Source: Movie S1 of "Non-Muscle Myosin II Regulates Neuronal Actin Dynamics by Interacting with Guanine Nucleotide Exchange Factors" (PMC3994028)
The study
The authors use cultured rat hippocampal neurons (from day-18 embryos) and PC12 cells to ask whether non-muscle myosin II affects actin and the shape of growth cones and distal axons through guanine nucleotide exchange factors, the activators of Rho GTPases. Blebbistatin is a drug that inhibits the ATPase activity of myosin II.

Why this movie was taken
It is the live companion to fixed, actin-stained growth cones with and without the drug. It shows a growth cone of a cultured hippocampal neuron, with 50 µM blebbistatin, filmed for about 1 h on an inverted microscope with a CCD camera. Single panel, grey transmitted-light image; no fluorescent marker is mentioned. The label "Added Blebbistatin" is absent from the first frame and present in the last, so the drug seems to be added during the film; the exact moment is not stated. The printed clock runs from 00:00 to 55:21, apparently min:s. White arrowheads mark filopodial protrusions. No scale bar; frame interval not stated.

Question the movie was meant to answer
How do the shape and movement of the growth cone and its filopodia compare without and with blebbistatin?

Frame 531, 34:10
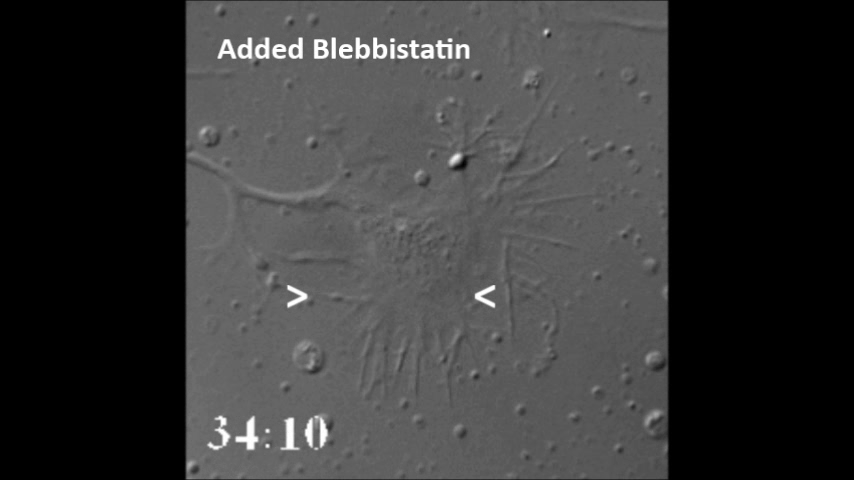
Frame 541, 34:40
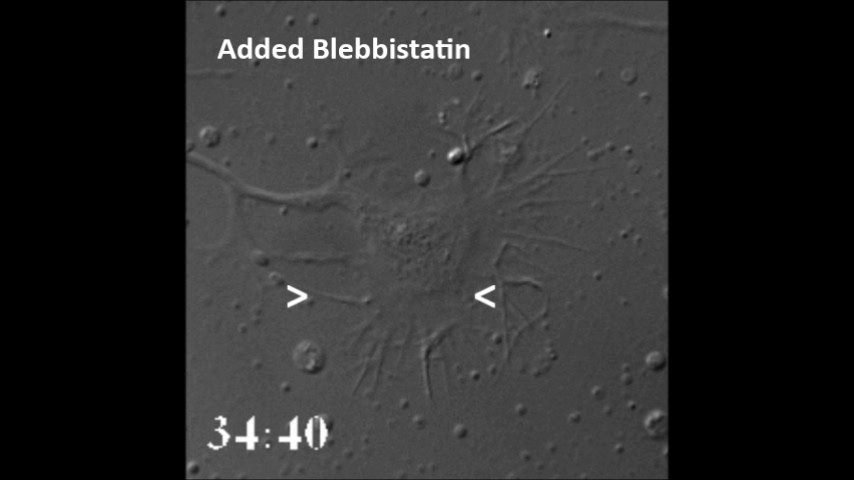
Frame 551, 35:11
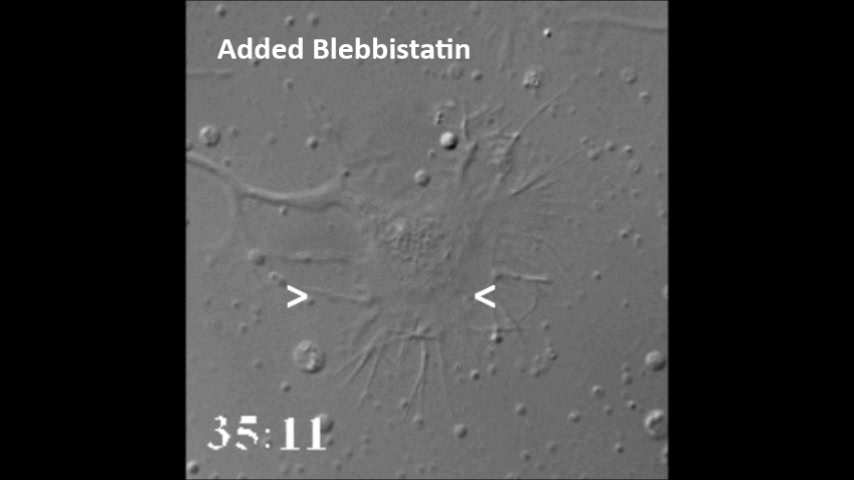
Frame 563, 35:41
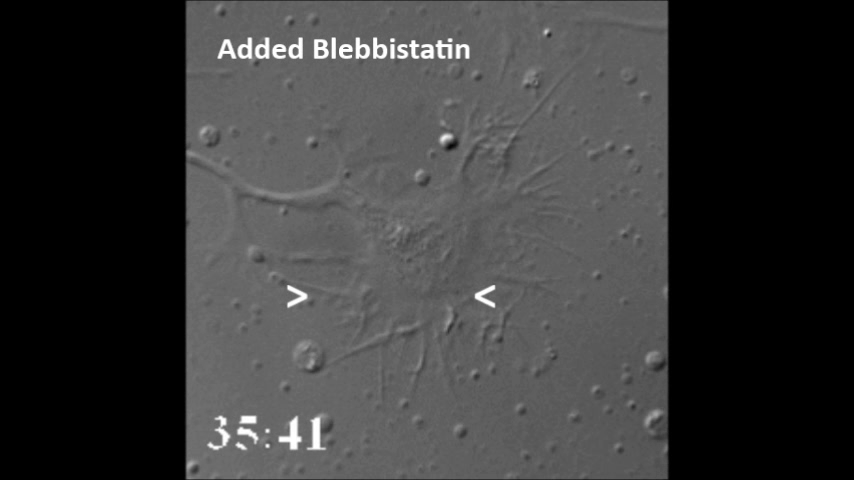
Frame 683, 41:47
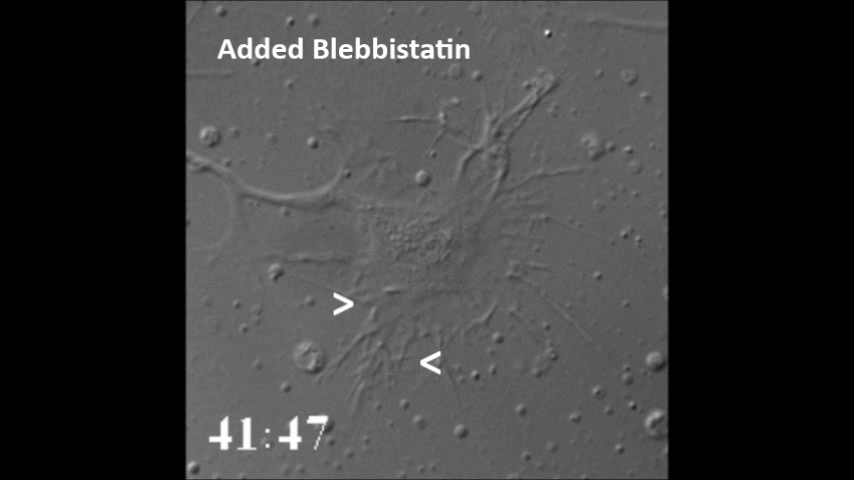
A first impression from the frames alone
The side arm seems to advance from one adherent particle cluster to the next. Seen: the arm's two-sided base closes around an adherent cluster that was there from the first image. By 41:47 its extension reaches a second, preexisting cluster farther out. By 45:48 the filopodia-bearing tip node sits near that cluster, and the tip later passes a small particle on the way to the neighbouring process. The main cone makes no net advance during this time. Established: growth cones pull and consolidate where actin couples to adhesive contacts. Inference: with myosin II weakened, debris could act as adhesive stepping stones, so that scattered filopodial turnover becomes one directed branch only where anchors line up. The two-sided base could be membrane that parted around an obstacle and then became two cables.

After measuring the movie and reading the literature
New nerve branch touches debris as it grows
In one drug-treated nerve growth tip, a single new side branch grew from beside one clump of debris to a second clump, which changed shape on contact, but its path met no more debris than chance in all but one borderline test, so guidance by debris is not shown.

Missing or adverse tests first. There is one arm in one cone, no untreated or clean-substrate comparison, and the test of the idea that debris sets the path came out at chance in 5 of 6 settings. The claim kept is therefore narrow: in 1 of 1 arm, contact with debris goes with a changed cluster and a bent shaft.

The sequence is real. Both clusters lie there in the first images and the field drifts only 2-3 px. Cluster 1 has filopodia beside it early, but a stable limb and a filopodia-bearing node form only at frames 571-643. A thick process reaches cluster 2 at 671-701. The cluster's likeness to its early image falls from 0.86 at 661 to 0.38 at 683, recovers to 0.73 at 711, and is about 0.2 from 751. The recovery shows that overlap by the process explains part of the drop; still, its bright body is gone at 861-941, leaving a small ring and speck. Distant particles stay near 0.9. The shaft passes right of the cluster at 731 and is kinked along its left side with a new node at 761-791. Adhesion and traction are inferred, not measured.

Did debris choose the route? Compared with 3000 random placements the arm met an ordinary number of particles (P=0.59 for all, 0.23 for medium and larger). Only the 16 largest gave P=0.048, and 0.11 with a wider tolerance. Contact is not sufficient: the big lower-left particle is touched several times without a branch or lasting change. The bright dot also keeps its shape. Movie S2 shows a process advancing about 60 px over substrate with only two small specks, though it is the main tip and not a side arm. The last turn may owe more to the neighbouring neurite, joined by a thin process at 831-841.

The paper partly reports the behaviour: treated growth cones sometimes fragment into smaller ones that become neurite-like processes. Figures 1, 2, 3, S3 and S4 show fixed treated cones, one with a lobe, and no particles. The nearest opened study shows beads coupled to growth cone actin flow even in blebbistatin.

I favour a known drug-induced daughter growth cone that meets and is bent by debris (about 70%). Debris selecting the branch is left at about 10%. Repeated arms on clean and dotted substrates, with and without drug, would decide.

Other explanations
1) Debris as stepping stones that select the branch, about 10%. For: two large clusters near the path, node beside cluster 2. Against: 5 of 6 path tests, 1 arm chosen after the fact, branchless contact elsewhere. 2) Guidance or capture by the neighbouring neurite as main driver, about 15%. For: thin process joins it by 831-841 and the shaft turns that way later. Against: no stable link is visible when the arm starts (571-643). Not tested by measurement. 3) Coincidence with no mechanical interaction, about 5%. For: overlap explains part of the correlation drop. Against: lasting loss of the cluster's body and the kink. 4) Drift, focus or splice artefact: excluded as main cause by stable distant particles. The base as membrane parted around an obstacle cannot be told from two bundles flanking a particle in these images.

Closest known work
Nearest opened: PMC3765355 (passages read): apCAM beads on Aplysia growth cones couple to actin flow, also in 50 µM blebbistatin at about half speed; it cites steering by restrained beads (Suter 1998, not opened). Different: defined ligand, trapped beads, no branch. PMC3994028 (source, passages read): same drug and cells, fragmentation into neurite-like processes, no debris. PMC4493769 (passages read): review, central domain moves toward strong adhesion at apCAM beads. PMC3765352 (passages read): hippocampal filopodia climb obstacles in minutes, no drug. PMC7563147 (passages read): review, blebbistatin promotes minor process extension that needs microtubules. PMC5299216, PMC6689027: search openings only. Left as new: one example of contact between a drug-induced arm and unspecific debris.

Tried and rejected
A check returned nothing; replaced by a check. The first null test included edge and clock detections; repeated in a check. An automatic contact survey of 19 particles was not used for counting: arrowhead and label overlays, the moving bead and drift trigger it (for example ring458, 89 of 95 images). It did show that dot, chain and lower-left particle keep their shape despite processes near them, so contact does not always change debris. The lower-left particle's drop to about 0.6 in a check comes with an overlay and a process on it. The S2 tip measure jumped at frame 51. A loose bead carried along the cone and up beside the arm base does not test guidance. Not possible here: untreated arms (only about 10 min before drug), repeats, molecular markers.

